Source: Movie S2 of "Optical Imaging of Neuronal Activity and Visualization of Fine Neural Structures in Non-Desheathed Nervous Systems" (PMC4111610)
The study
The authors bath-apply the voltage-sensitive dye RH795 to isolated invertebrate nervous systems with the ganglion sheath left in place, and test whether it can stain neurons and report their activity. Most recordings use the stomatogastric ganglion of the crab Cancer borealis, which contains the circuits for the pyloric and gastric mill (chewing) rhythms.

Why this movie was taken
To record the four gastric mill (GM) neurons and Interneuron 1 (Int1) at the same time, without averaging, in a ganglion with its sheath on. A gastric mill rhythm was elicited by stimulating a sensory nerve (dpon). Right: photo of the RH795-stained ganglion (orange; 10x objective) with five marked regions, GM1-GM4 in red and Int1 in green; a more intense colour represents depolarization. Left: fluorescence of each region over time in seconds, in matching colours; the vertical dotted line marks the moment shown on the right. Sampling 20 ms; playback twice real speed. Scale bar probably 100 µm (given for the matching figure).

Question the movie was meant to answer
Does the fluorescence of each of these five neurons change over time, and how do the changes compare between neurons?

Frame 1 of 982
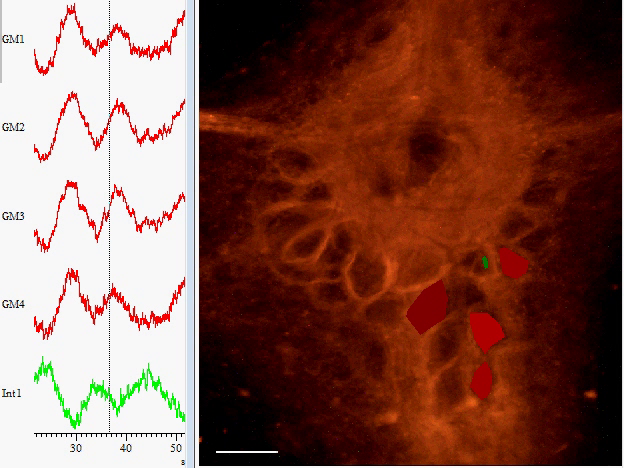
The stomatogastric ganglion drives the crab's foregut muscles through a central neuropil, where its neurons make their synapses, and surrounding cell bodies, seen here as dark profiles with RH795-stained rims. The four GM cells are motor neurons that help protract the chewing teeth; Int1 is active in the opposite phase, retraction. In earlier work, Int1 and another protractor neuron, LG, inhibit each other and form the core of the gastric mill rhythm generator. Stimulating the dpon excites mechanosensory axons, which activate descending projection neurons that start this rhythm. RH795 sits in the membrane and reports voltage, so the experiment asks whether single-trial fluorescence from somata under an intact sheath can follow all five neurons at once.

The rhythm is already running. At the cursor, about 36–37 s, all four GM neurons are depolarizing toward a peak near 38 s, while Int1 is already declining toward a trough. The displayed traces also cover the previous cycle, when the GM signals peaked together near 29 s as Int1 reached its minimum. Shared drive, electrical coupling among GMs, or both could synchronize them. The opposite sign in Int1 argues against a uniform artifact, such as bleaching, as the main source.

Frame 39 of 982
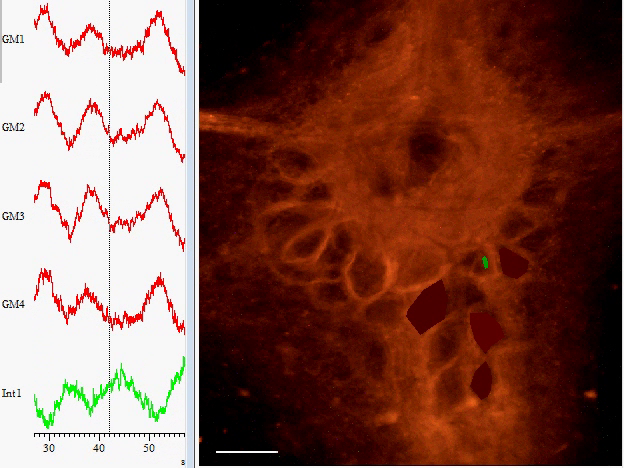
The circuit switches from protraction to retraction. The four GM neurons finish depolarizing at about 37–38 s, then repolarize over roughly 4 s to their trough, while Int1 bottoms out near the GM peak and recovers to a depolarized level by 42 s. Int1 lies right beside one GM soma yet moves oppositely, so light scattered from that neighbour cannot dominate its signal.

The GM cells are not perfectly matched. Each soma follows one labelled trace: the large soma is GM1, the middle one GM2, the one farthest from Int1 GM3, and Int1's neighbour GM4. GM4 crests first and is already fading at 38 s, when GM2 and GM3 are brightest and GM1 is only moderately depolarized. In earlier work the GMs are only weakly coupled to one another [PMC5767152], while projection neuron CPN2 excites them and LG through electrical synapses [PMC7889077], so unequal drive could survive the coupling. Repolarization probably reflects LG's burst and CPN2 drive ending, which would also release Int1 from inhibition.

Compared with the burst at 29 s, GM1 and GM4 climb only about two thirds of their range, GM2 and GM3 over four fifths, and Int1's dip is shallower. A weaker protraction probably inhibits Int1 less.

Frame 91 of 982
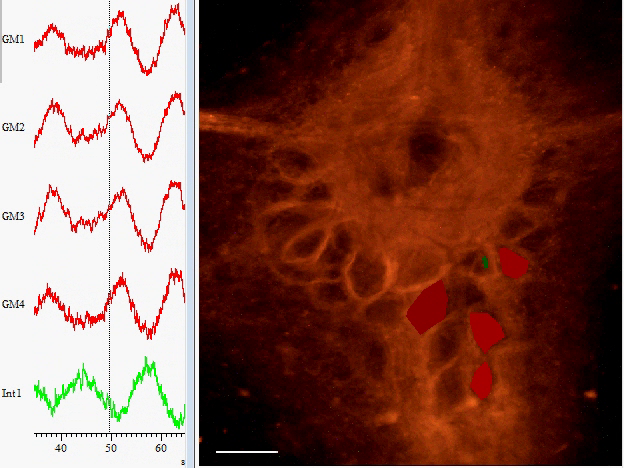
The circuit holds in retraction for several seconds, then switches abruptly back to protraction. From about 42 to 48 s the GM neurons stay near their trough while Int1 peaks around 44–45 s and then gradually repolarizes. The steep, nearly joint GM depolarization comes only at about 49 s, when Int1 has already lost about two thirds of its peak-to-dip range. Int1 therefore yields first here, about a second before the GMs at half amplitude, so this switch looks more like release from Int1's inhibition than an escape from it at full strength. In earlier work on the MCN1-driven rhythm, slow excitation builds in LG while the pyloric pacemaker rhythmically inhibits Int1, until LG crosses threshold during one of these disinhibitions [PMC7889077]. Such a mixture of rising drive and weakening inhibition would fit, but LG is not recorded.

The GMs approach the switch differently: GM2 and GM3 creep upward from about 46 s, whereas GM1 stays nearly flat and GM4 flat until both step up. GM4 also lies lowest within its own range during the wait. Unequal input or coupling is probable, though slow drift could contribute to the creep.

This retraction lasts far longer than the brief one near 34 s, so cycle period seems to vary partly through the wait for release.

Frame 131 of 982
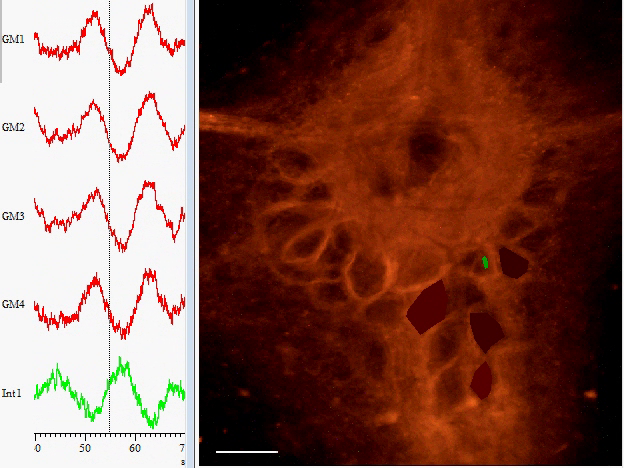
The four GM neurons complete this protraction and hand over to retraction. They depolarize to a nearly joint peak at about 52 s, while Int1 sits at its minimum, then repolarize together as Int1 climbs. By about 55 s all four are well hyperpolarized and Int1 is clearly depolarized. GM1 and GM4, the weak pair at 38 s, have recovered to about nine tenths of their range, while GM2 and GM3 end at about their earlier height.

In earlier work on MCN1-driven rhythms, LG's own burst presynaptically inhibits MCN1 where it enters the ganglion [PMC11211724], so the excitation sustaining LG should decay until its burst ends. That slow decay probably sets this turnover too, withdrawing drive from the GMs and disinhibiting Int1.

The GM cells fall together this time: all four and Int1 pass half amplitude within about 0.2 s of one another near 54.2 s. Brief differences in brightness on the way down change order from moment to moment, so they do not show a fixed ranking. A common loss of drive explains this fall better than separate timing in each cell, and neither side visibly leads.

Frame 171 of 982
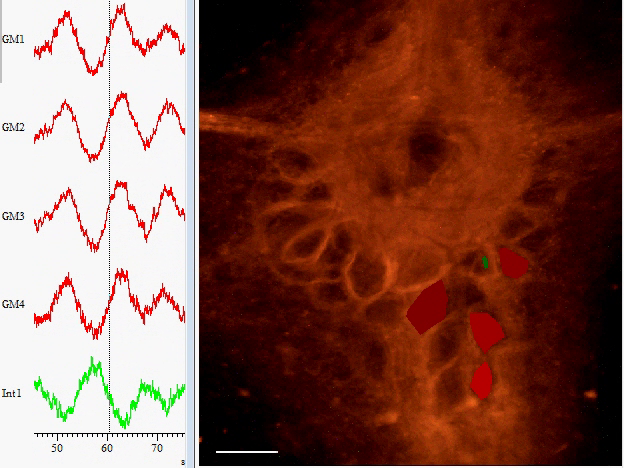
The circuit turns from retraction back to protraction without the earlier plateau. The four GM neurons reach a shared, deep trough at about 57–58 s, as Int1 reaches its most depolarized level. The GMs then depolarize slowly at first and more steeply after 59 s, while Int1 repolarizes and is well down by 60 s.

The GMs already begin to depolarize at about 58 s while Int1 is still near its peak. That order could mean the protractor side starts to escape inhibition, but Int1 and the GMs pass half amplitude together near 60 s, so neither clearly leads. LG and CPN2 are unrecorded, and a shared change in projection-neuron drive would also move both sides at once. Faster-building drive could explain why the wait is shorter than before.

From about 57 s the displayed record stops being new: the traces repeat those shown from 23 s, 33.7 s earlier, down to their small fluctuations in all five neurons. A living circuit would not reproduce its noise, so a stretch of recording is being replayed. The colours from here to about 70 s still show, for the first time, how each soma behaves in the large burst first displayed at 29 s.

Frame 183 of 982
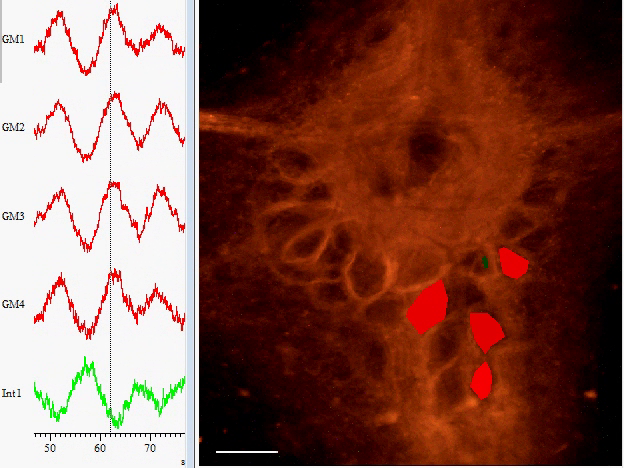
The protractor side takes over fully: between about 60 and 62 s the four GM neurons depolarize nearly to their peak, while Int1 falls almost to its minimum near 63 s. The GM cells start unevenly, with the one farthest from Int1 brightest and the large soma and Int1's neighbour darkest, but finish at nearly equal intensity. That convergence fits late recruitment by common drive and electrical coupling better than lasting differences in strength, although frame-to-frame jitter blurs the exact order.

The rise slows near the top, so the GM neurons are probably approaching a balance between excitatory drive and their own outward currents. At 20 ms sampling and from the soma, the signal mainly reports this slow envelope rather than single spikes.

This protraction follows the deepest displayed GM trough. The GM peaks are somewhat higher and Int1's dip deeper than at 52 s, extending the paired variation to this phase. Recovery from stronger inhibition could boost the burst, but stronger projection-neuron drive would explain it too.

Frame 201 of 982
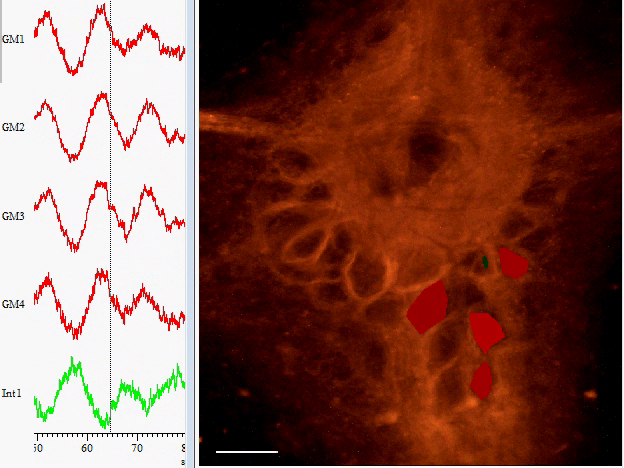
The protractor side starts to let go before Int1 takes over. The four GM neurons crest near 63 s and begin to repolarize by about 64 s, while Int1 is still at its minimum. GM3 drops sharply at about 64 s, and Int1 steps up roughly half a second later. That order fits the protractor burst failing first and Int1 then being released from inhibition, rather than Int1 forcing the burst to end. A decay of the LG burst and of CPN2 drive would produce it, but neither is recorded, so this stays tentative.

GM1, the large soma, fades first, then GM3, the cell farthest from Int1, with GM2 and Int1's neighbour GM4 the last to leave the peak. At 38 s GM4 faded early instead, so the order in which the GMs begin to repolarize varies between bursts, and noise may add to it. Weak coupling among the GMs would allow small staggering like this.

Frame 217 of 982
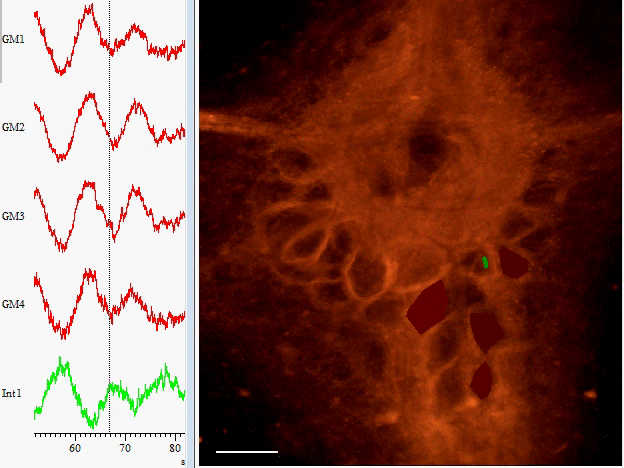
The circuit moves into a weak retraction. Between about 64.6 and 67 s all four GM neurons repolarize while Int1 depolarizes only to an intermediate plateau. GM1 and Int1's neighbour GM4 are the dimmer pair by 65 s while GM2 and GM3 stay brighter, then those two drop within about half a second and all four converge by 66 s. GM4 thus leaves its peak late but falls fast. The staggering probably means the GMs lose drive at slightly different rates, with coupling too weak to lock them tightly, though noise blurs the order.

The GMs repolarize less far than at 57 s, and Int1 recovers only part of its range, about 60% instead of nearly all. Int1 seems to gain strength only as far as the protractors lose it, as mutual inhibition between LG and Int1 would predict. A shared weakening of projection-neuron modulation could also keep both sides shallow, and this one record cannot separate the two.

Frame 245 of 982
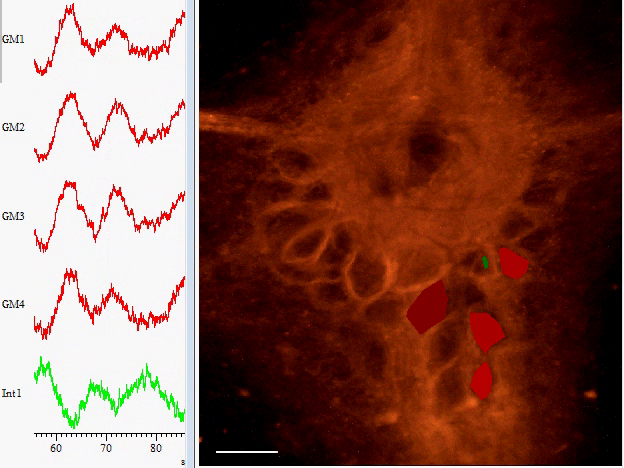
The circuit leaves its weak retraction and starts the next protraction. GM2 and GM3 reach their trough last, near 68 s, after GM1 and GM4 have bottomed out. By about 70.5 s three GMs are strongly depolarized while the large soma, GM1, lags, so they share the switch but not its strength.

Int1 holds its intermediate plateau while the GMs turn, then slips down from about 69 s. The GMs cross half amplitude 0.5–1 s before Int1, which favours the protractors escaping over Int1 simply falling silent. Weak Int1 inhibition would make such an escape easy. This is the only one of the displayed switches in which the GM side leads at half amplitude.

The turnaround itself needs caution. The replay repeats every 33.7 s, and if the recording begins at zero on its axis, one copy joins the next at 67.4 s, within this shallow retraction. There GM3 drops sharply while GM4 jumps up, each by about a fifth of its range, which is odd for neurons sharing a drive. Comparable jumps occur elsewhere, so a join is possible, not proven; if real, the brief retraction and short wait would not be the circuit's own.

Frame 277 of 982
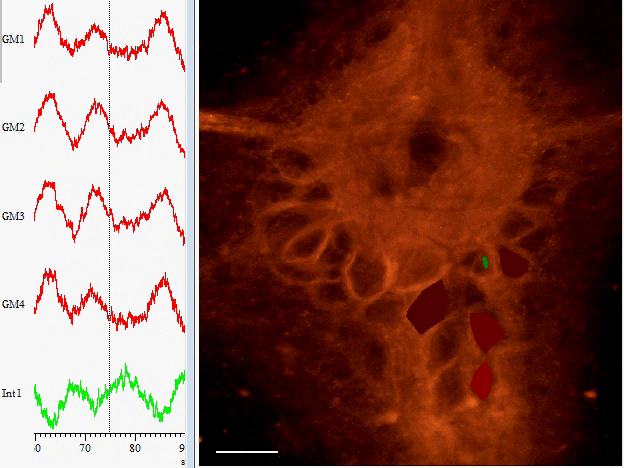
The circuit completes a weak protraction and turns back to retraction, and the GM neurons do so as two pairs. Int1's neighbour, GM4, crests first, near 71 s, and GM1 is only moderately depolarized; both decline from about 72 s. GM2 and GM3 stay strongly depolarized until nearly 73 s, then repolarize over about 2 s, and by 75 s GM1 and GM4 are already close to their trough. Coupling evidently does not equalize the four cells here, so input or coupling strength probably differs. Unequal CPN2 drive is a likely candidate.

Int1 reaches only a shallow minimum near 72 s and starts back while GM2 and GM3 are still near their peak. The protractors therefore do not all let go before Int1 recovers, unlike in the large burst.

This is the burst already seen at 37–41 s, replayed with the same fluctuations in every neuron. It shows the pairing more clearly but is not a second example of it, so how often weak bursts divide the GMs this way remains unknown.

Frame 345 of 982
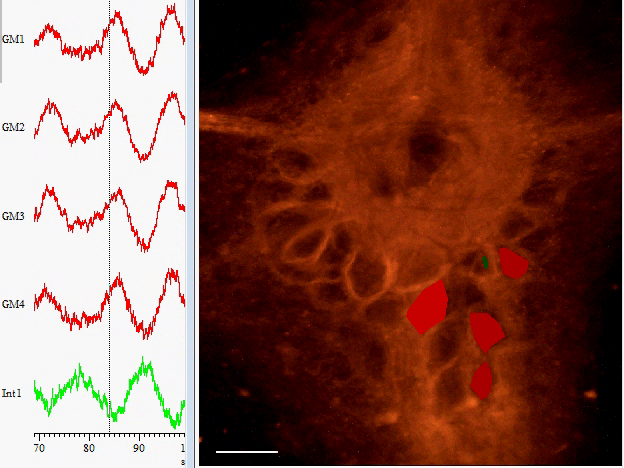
The circuit sits through the long retraction, then switches abruptly to protraction. The GM neurons stay near their trough from about 76 to 82 s, while Int1 peaks near 78 s and repolarizes slowly. By 82.5 s Int1 is already low, and the GMs depolarize steeply only between then and 84 s. Int1's decline thus precedes the switch. LG could be inhibiting Int1 gradually before it bursts, Int1 could be losing its own drive, or pyloric inhibition of Int1 could be gaining ground.

GM1, among the weakest in the small burst just before, is now the brightest of the four, so its weakness there is not a fixed property of the cell or of its dye staining. GM4 also rises late and fast. The long wait could let excitatory drive rebuild, with these two cells depending on it most.

The whole sequence is the one already seen at 41–50 s, replayed with its noise. The long wait after the weak burst is therefore one observation, and it cannot show memory between cycles.

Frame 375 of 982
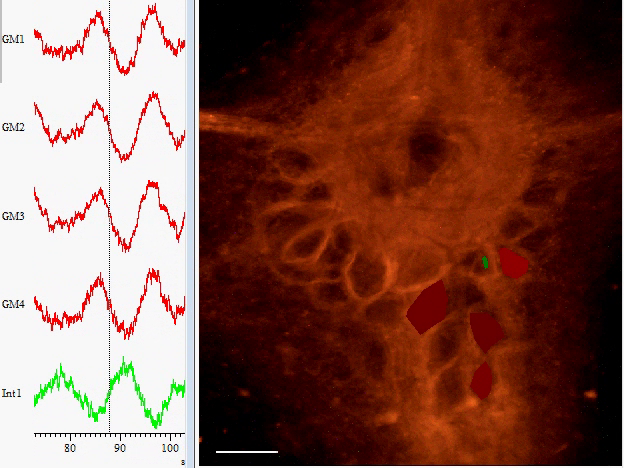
The protractor burst ends and the circuit switches back to retraction. The four GM neurons crest between about 85 and 86 s and have clearly repolarized by 88 s. Int1 stays near its minimum until about 86 s, then begins depolarizing, slowly at first and more steeply after 87 s. The two sides change together: on average they pass half amplitude within a few tenths of a second of each other. LG's burst is probably waning, so the GMs lose drive while Int1 is disinhibited.

Int1's neighbour, GM4, is briefly the brightest cell at 88 s, but its order relative to the others changes within half a second. The four GMs fall nearly in step here, unlike in the weak burst, where GM1 and GM4 gave way first. Stronger common drive could carry all four cells together and mask differences that show when drive is small.

This is the fall already seen at 50–54 s, shown a second time, so it supports the earlier reading without adding a new cycle.

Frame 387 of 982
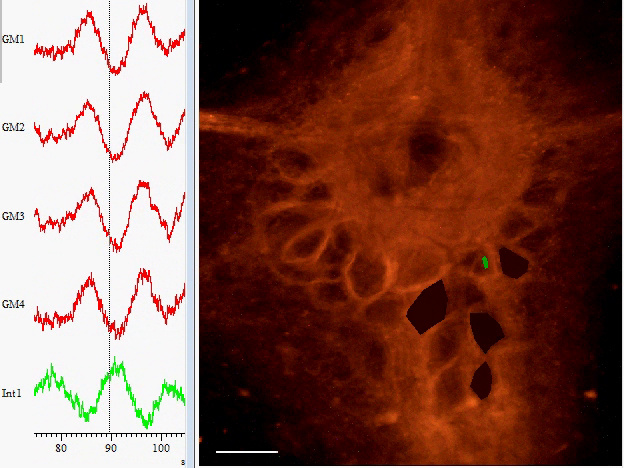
The circuit settles into strong retraction. Between about 88 and 89.7 s, all four GM neurons finish most of their repolarization and converge near their trough, while Int1 depolarizes toward its peak. Int1 gains most of its signal by about 89 s, before the last GM cells are fully dark, so the two sides probably reinforce each other: as LG's burst fades, Int1 is disinhibited and suppresses LG further, removing what remains of the drive to the GMs. In earlier work Int1 also projects to the commissural ganglia and influences at least one descending neuron [PMC12450063], so it could weaken that drive at its source too. The GM fall then slows, probably as the cells approach the potential set by leak and inhibition.

The middle GM stays among the darkest cells, while Int1's neighbour and the large soma each flicker bright once on the way down. Such single-trial noise is as large as the timing differences between cells, so no order among them can be read here. The stretch is a replay of the retraction first shown at 54–56 s.

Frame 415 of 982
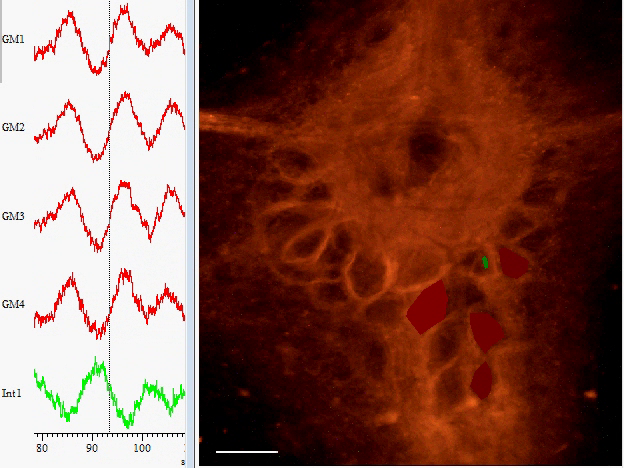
The circuit turns from its strong retraction into protraction with almost no plateau. The four GM neurons stay near their trough from about 90 to 92 s while Int1 is at its most depolarized. At about 92.5 s GM3 and GM2 are slightly depolarized while Int1 is still high; within another second all four have depolarized clearly and Int1 has dropped sharply. The first movement is on the GM side, but Int1 then makes its steepest fall before the GMs make their steepest rise. An LG escape that quickly suppresses Int1 would fit, and so would Int1 weakening as projection-neuron drive rises in both. LG remains unrecorded.

Int1's neighbour, GM4, is the last to leave its trough, and GM1 jumps from near-trough to the brightest of the four for a moment. Its lead lasts only a fraction of a second and probably includes noise.

The record here is the turnaround shown at 56–60 s, replayed. Its repetition therefore says nothing about how reliably the circuit follows a strong retraction with a short wait.

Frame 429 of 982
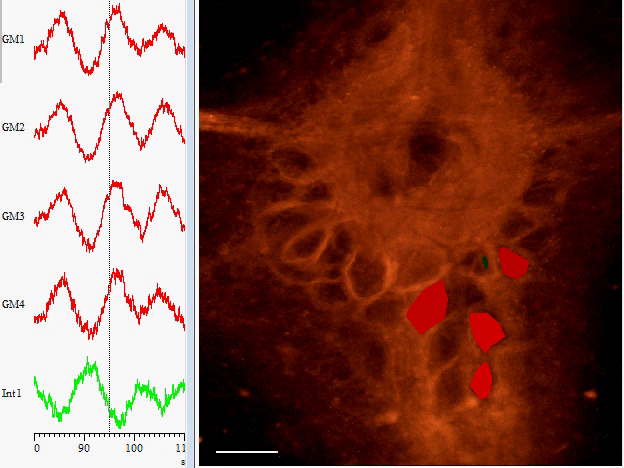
The protractor side takes over: between about 93.5 and 95 s all four GM neurons depolarize most of the way toward their 97 s peak, while Int1 falls most of the way to its minimum. Int1's steepest drop has already passed by 93 s, and the sharpest jumps of GM2 and GM3 follow about a second later, although both sides pass half amplitude together. A burst building in LG would do this if it inhibits Int1 at once but recruits the GMs later. In earlier work the GMs do fire late in the LG burst, and CPN2 excites both LG and the GMs electrically [PMC7889077]. LG is not recorded, so the sequence remains a proposal.

GM1 and Int1's neighbour GM4 lag GM2 and GM3 by up to half a second before nearly catching up. Lower coupling or drive in those two cells could delay them, and strong common drive could then pull them level.

This rise is the one already seen at 60–61 s, replayed, so the identical lag does not test whether the order is consistent.

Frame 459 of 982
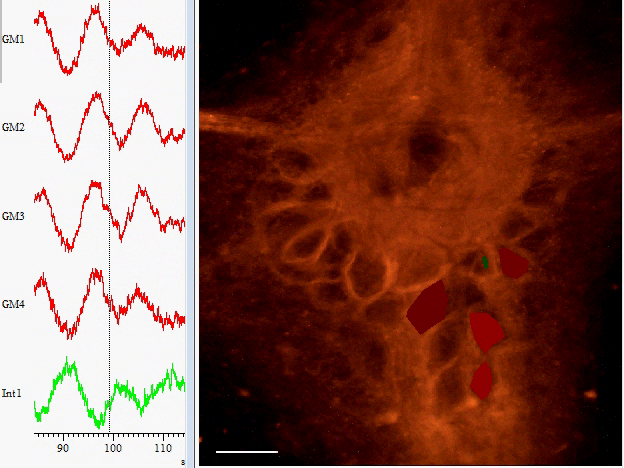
The protractor burst peaks and gives way to retraction. The four GM neurons stay strongly depolarized from about 95.7 to 97 s while Int1 reaches its minimum, then repolarize as Int1 begins to recover. Int1 is still near its minimum at 97.6–98 s, when GM1 has already dropped and GM2 and GM4 are still strongly depolarized; it climbs clearly only after 98.2 s. The protractors thus start to fail slightly before Int1 recovers. This fits a waning LG burst and CPN2 drive releasing the GMs while disinhibiting Int1.

GM1, the large soma, falls first, then GM3. Int1's neighbour GM4 holds on, then drops quickly, so that by 99 s it and GM1 are the most repolarized. A cell can therefore leave its peak late and still fall fastest, which would fit GM4 having a weaker tie to its partners than to the common drive, although this is a guess.

The same sequence at 63–65 s was the same stretch of recording, so its recurrence here gives no evidence that the order depends on the cycle.

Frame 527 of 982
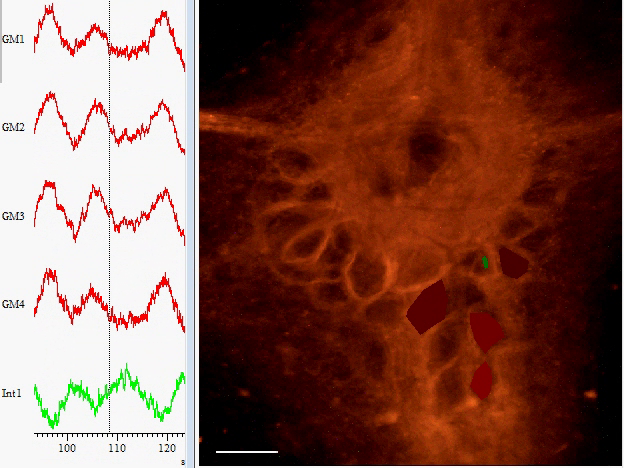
The circuit runs through a whole weak cycle. After a brief retraction, in which Int1 recovers only partway and the GM neurons bottom out near 101–102 s, all four GMs are half depolarized by about 104 s while Int1 is still fairly high. The GM lead and weak Int1 inhibition fit an easy escape by LG, unless the turnaround at 101.2 s is a join between copies of the record.

At the peak, near 105–106 s, GM2 and GM3 depolarize strongly, but GM1 and Int1's neighbour GM4 only moderately, and these two are back near their trough by 108.5 s. Int1 is already recovering by 107 s. GM1 and GM4 also reach the smallest share of their own range in this burst, so the difference does not come simply from a weaker dye signal. They may need more LG or projection-neuron drive than GM2 and GM3, which would grade how many protractor motor neurons take part in a weak chew.

The same weak burst appeared at 38 and 72 s as part of the replayed record. It is one burst shown three times, so the pairing is clear here but not shown to be reproducible.

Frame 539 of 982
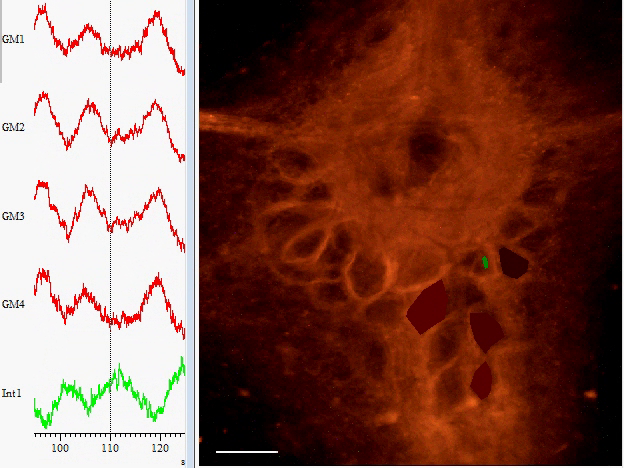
The circuit finishes leaving the weak burst and enters the long retraction. GM2 and GM3 were still partly depolarized at 108.5 s and repolarize to near their trough by 110 s, the middle cell GM2 getting there first. GM1 is already low and barely changes, as does Int1's neighbour GM4. The pair that depolarized more thus loses its drive last. Int1 is already well recovered and depolarizes only a little further.

The GM cells stop well short of the deep trough at 91 s, although Int1 is strongly depolarized. GM2 and GM3 lie at about a third of their range, roughly as high as in the brief retraction near 101 s, when Int1 was less depolarized. GM trough depth therefore does not simply follow Int1's strength; residual projection-neuron excitation or coupled drive probably holds these cells up.

This entry into retraction was already seen at 75–76 s in the replayed record. Strong retractions at 57 and 91 s are likewise one event shown twice, so neither supports a pattern longer than the cycle.

